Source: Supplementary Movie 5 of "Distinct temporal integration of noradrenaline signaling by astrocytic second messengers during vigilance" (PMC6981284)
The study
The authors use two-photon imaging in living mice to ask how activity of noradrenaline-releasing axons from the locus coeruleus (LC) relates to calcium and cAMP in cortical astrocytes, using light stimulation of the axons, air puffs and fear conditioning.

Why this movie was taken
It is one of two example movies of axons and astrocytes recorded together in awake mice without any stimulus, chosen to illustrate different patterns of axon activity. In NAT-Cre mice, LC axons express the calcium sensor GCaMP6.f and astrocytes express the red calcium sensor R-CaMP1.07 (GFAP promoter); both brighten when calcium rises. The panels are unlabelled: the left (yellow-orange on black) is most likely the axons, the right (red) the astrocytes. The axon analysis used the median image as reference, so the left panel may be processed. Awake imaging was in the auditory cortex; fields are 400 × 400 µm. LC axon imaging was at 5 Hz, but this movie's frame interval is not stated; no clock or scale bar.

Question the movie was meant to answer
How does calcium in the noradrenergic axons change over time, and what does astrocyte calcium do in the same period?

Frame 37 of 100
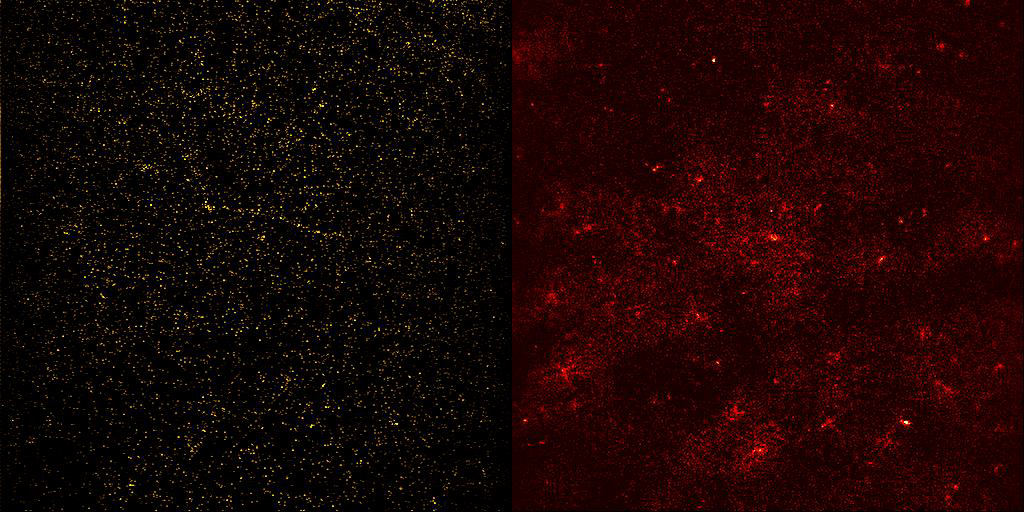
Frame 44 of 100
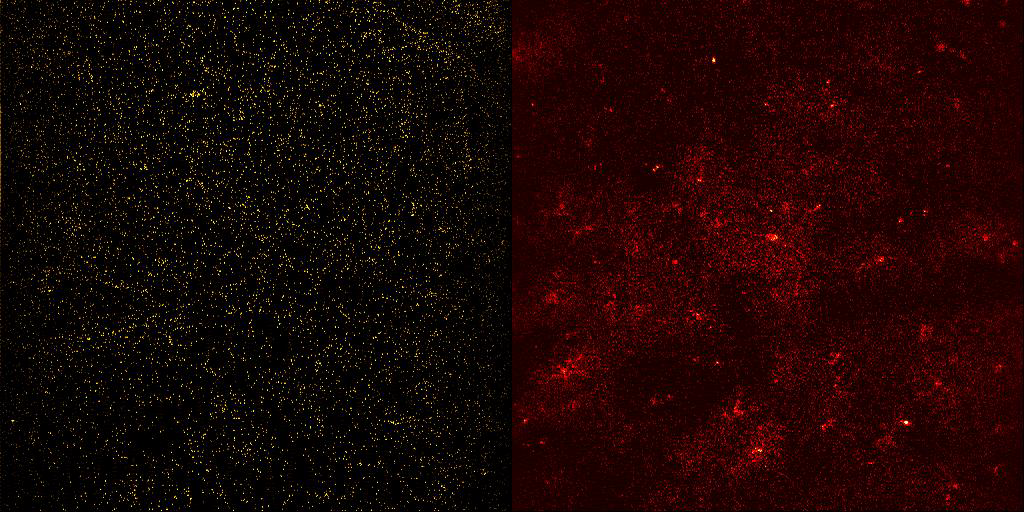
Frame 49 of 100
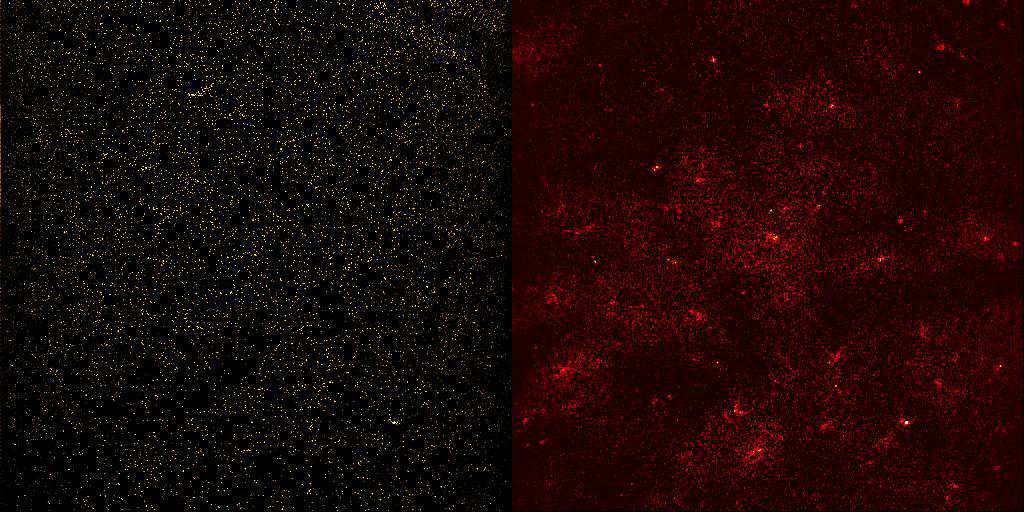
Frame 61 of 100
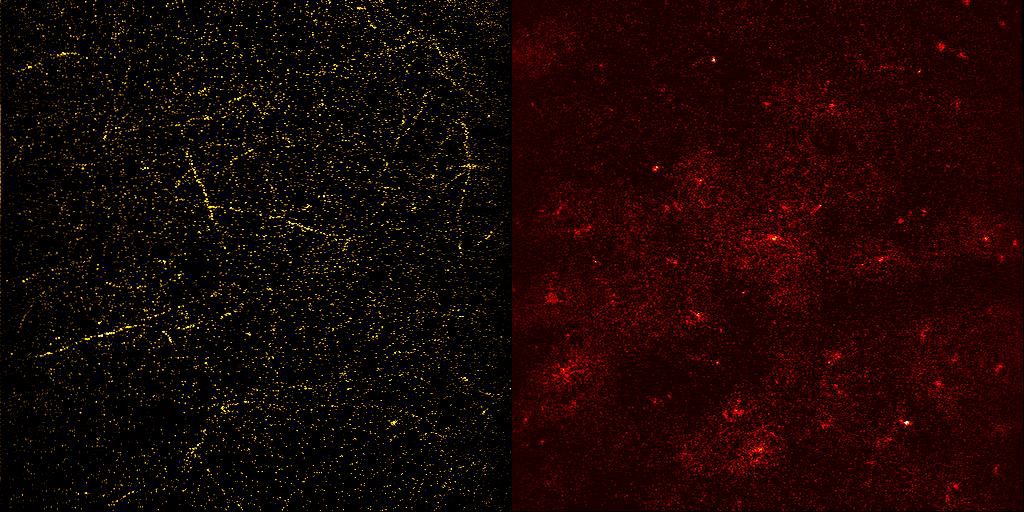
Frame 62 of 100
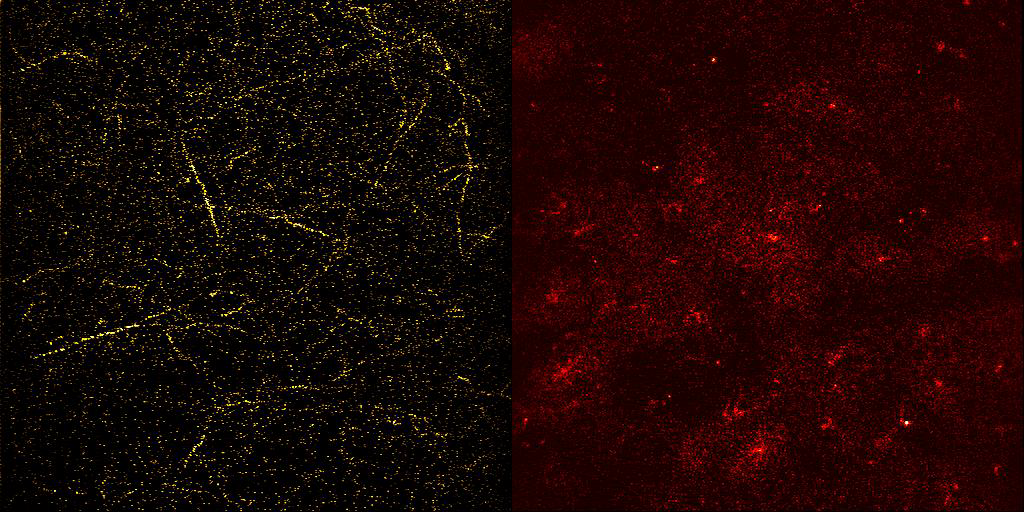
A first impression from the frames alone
Each brief LC volley is followed by patchy, non-somatic astrocyte calcium rises instead of silence or a field-wide surge. Seen: after the volleys starting at about frames 23, 61 and 89, local R-CaMP rises of 15-45% were noted in patches covering about 2-4% of the field, six to ten frames after axon onset, while bright somata hardly changed. A whole-field average would score these volleys as having no astrocyte response. Established in other work: noradrenaline acting on alpha1 receptors triggers store release in astrocytes with a lag. Inference: there may be a graded local mode below the threshold for a global astrocyte event. Single-frame noise is large, and arousal-linked synaptic activity could cause the same pattern.

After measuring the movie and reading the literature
Small astrocyte calcium patches follow brief noradrenergic axon bursts
In a 100-frame movie cited as showing that short bursts in noradrenaline axons leave astrocytes silent, small patches of astrocyte calcium really do brighten after 3 of 3 bursts, but three bursts in one mouse's field are too few to show that the bursts cause them.

Three things must be said first. There are only three axon volleys in one field; area-level timing tests are borderline (p=0.09); and no drug, noradrenaline sensor or behaviour was recorded, so cause is untested.

The paper cites this movie for the statement that short single-peak axon signals 'never resulted in detectable' astrocyte calcium. I asked whether the first reader's faint patches are real and whether they follow the axons.

They are real. Axons fire together at frames 23, 61 and 89. After 3 of 3 volleys, small astrocyte areas brighten by 25-36% on average while the rest of the field changes by 0-3%. Detection gives 73 positive events, 2 negative ones, and none in a frame-scrambled movie. The axon panel does not change there, and the central cell body stays within its noise. Slight dimming and a 0.3-pixel shift near the third volley hint at movement but would not make local bright patches.

Their timing is suggestive. Onsets run at 0.06 per frame before the first volley and 1.5-1.75 per frame shortly after each. In the reader's own 6-10 frame window there are 29 of 73 against 11 expected, p=0.02. Against this, 30 of 73 onsets fall outside even a 5-12 frame window, five come at frames 36-47 after hardly any axon activity, and the first two volleys alone give p=0.09.

The other axon-astrocyte movie, of the same field, has one long multipeak episode. Sparse patches appear 7-13 frames after its onset, then most of the field lights up. Patches after all three volleys sit where that surge is strong, beyond brightness-matched chance. An apparent closeness to axons did not survive the same control. So the simplest reading is an aborted start of the usual response, not a separate mode. Arousal-linked synaptic activity remains an open rival.

The source measured cell bodies unless noted. A reviewer asked about thin processes; Supplementary Fig. 12 relates awake microdomain calcium to cAMP only. Figures 4, 5 and 7 and Supplementary Figs 5 and 6 contain no axon-aligned patch analysis.

The idea is largely known: in hippocampus, events start in processes and fade before the soma when arousal is low, under LC control, and a spatial threshold separates local from whole-cell calcium in cortex. What is left as new is the pairing of natural LC volleys with process patches, 3 of 3 in one field. A deciding test would use many single-peak volleys with shuffled onsets, local alpha1 block and pupil recording.

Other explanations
1. Ordinary spontaneous microdomain activity, timed by chance. For: the paper shows such events in awake mice; n=3 volleys; 30 of 73 onsets off-window; area test p=0.09. Against: 1 onset in f10-27 against 12 in the next 8 frames, and 3 of 3 volleys followed by bursts of onsets. Likelihood 0.3.
2. Arousal or movement drives LC axons and local synaptic activity together, and synapses cause the patches. For: LC axon activity tracks arousal (abstract of PMC10238096); haze dips 1.8 and 2.6% at volleys 2-3 and a 0.3 px shift at f92; no closer-to-axon bias once matched. Against: nothing here; untested. Likelihood 0.3 as main cause, and it overlaps with noradrenaline gating.
3. Motion, focus or blood-volume artefact. For: those dips. Against: local 25-36% rises, 2 negative against 73 positive events, no match in the axon panel, stable puncta contrast. Likelihood 0.04.
4. Volley 1 (7-frame plateau) is a short multipeak event, so only 2 of 3 are clean single peaks. Plausible, 0.4; volleys 2 and 3 each still show patches, but the last is cut off by the movie's end.

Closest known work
PMC11089000 (passages read), nearest: events start in distal processes and some fade without reaching the soma when arousal is low; LC light stimulation promotes propagation and prazosin reduces it. Same: process-first, conditional spread under LC control. Differs: hippocampal CA1, with pupil or optogenetics rather than recorded single LC axon volleys.
PMC11649242 (passages read): sensory-evoked calcium stays local unless >23% of the arbor is active. Differs: no axons.
PMC10089924 (passages read): phasic noradrenaline precedes cortical astrocyte calcium; cites the multipeak claim. Differs: bulk sensor; no single-volley patch maps in the passages read.
PMC8827655 (passages read): stable microdomain hotspots. Differs: no LC axon recording in the passages read.
PMC4632942 (abstract only): mostly spontaneous microdomains, the null rival.
Left as new: process-level patches seen alongside natural LC volleys, 3 of 3 in one field, in the very movie cited for silence. Eight searches found no such alignment.

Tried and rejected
Fixed 6-10 frame averaged map: 0.7-1.2% area, and sham windows soon after volleys score higher because the rise is later. Field mean as readout: 46.6-49.6 with no clean volley response. Area-level shift test: p=0.09. Volleys 1-2 alone: p=0.09. Distance to axons: apparent bias (p=0.13, 0.01, 0.04) vanished with brightness matching (p=0.31, 0.32, 0.08), so dropped. Recurrence of sites: 3.5-6.6 times chance unmatched; matched, volley-1 sites recur in 2 (p=0.017), volley-2 sites in 3 (p<0.001), volley-2 sites in 1 p=0.08, volleys 1 and 3 not (p=0.54, 0.61), partly persistence. Separate graded mode: not favoured, as Movie 4 passes through the same stage. Bleed-through or motion as whole cause: rejected.

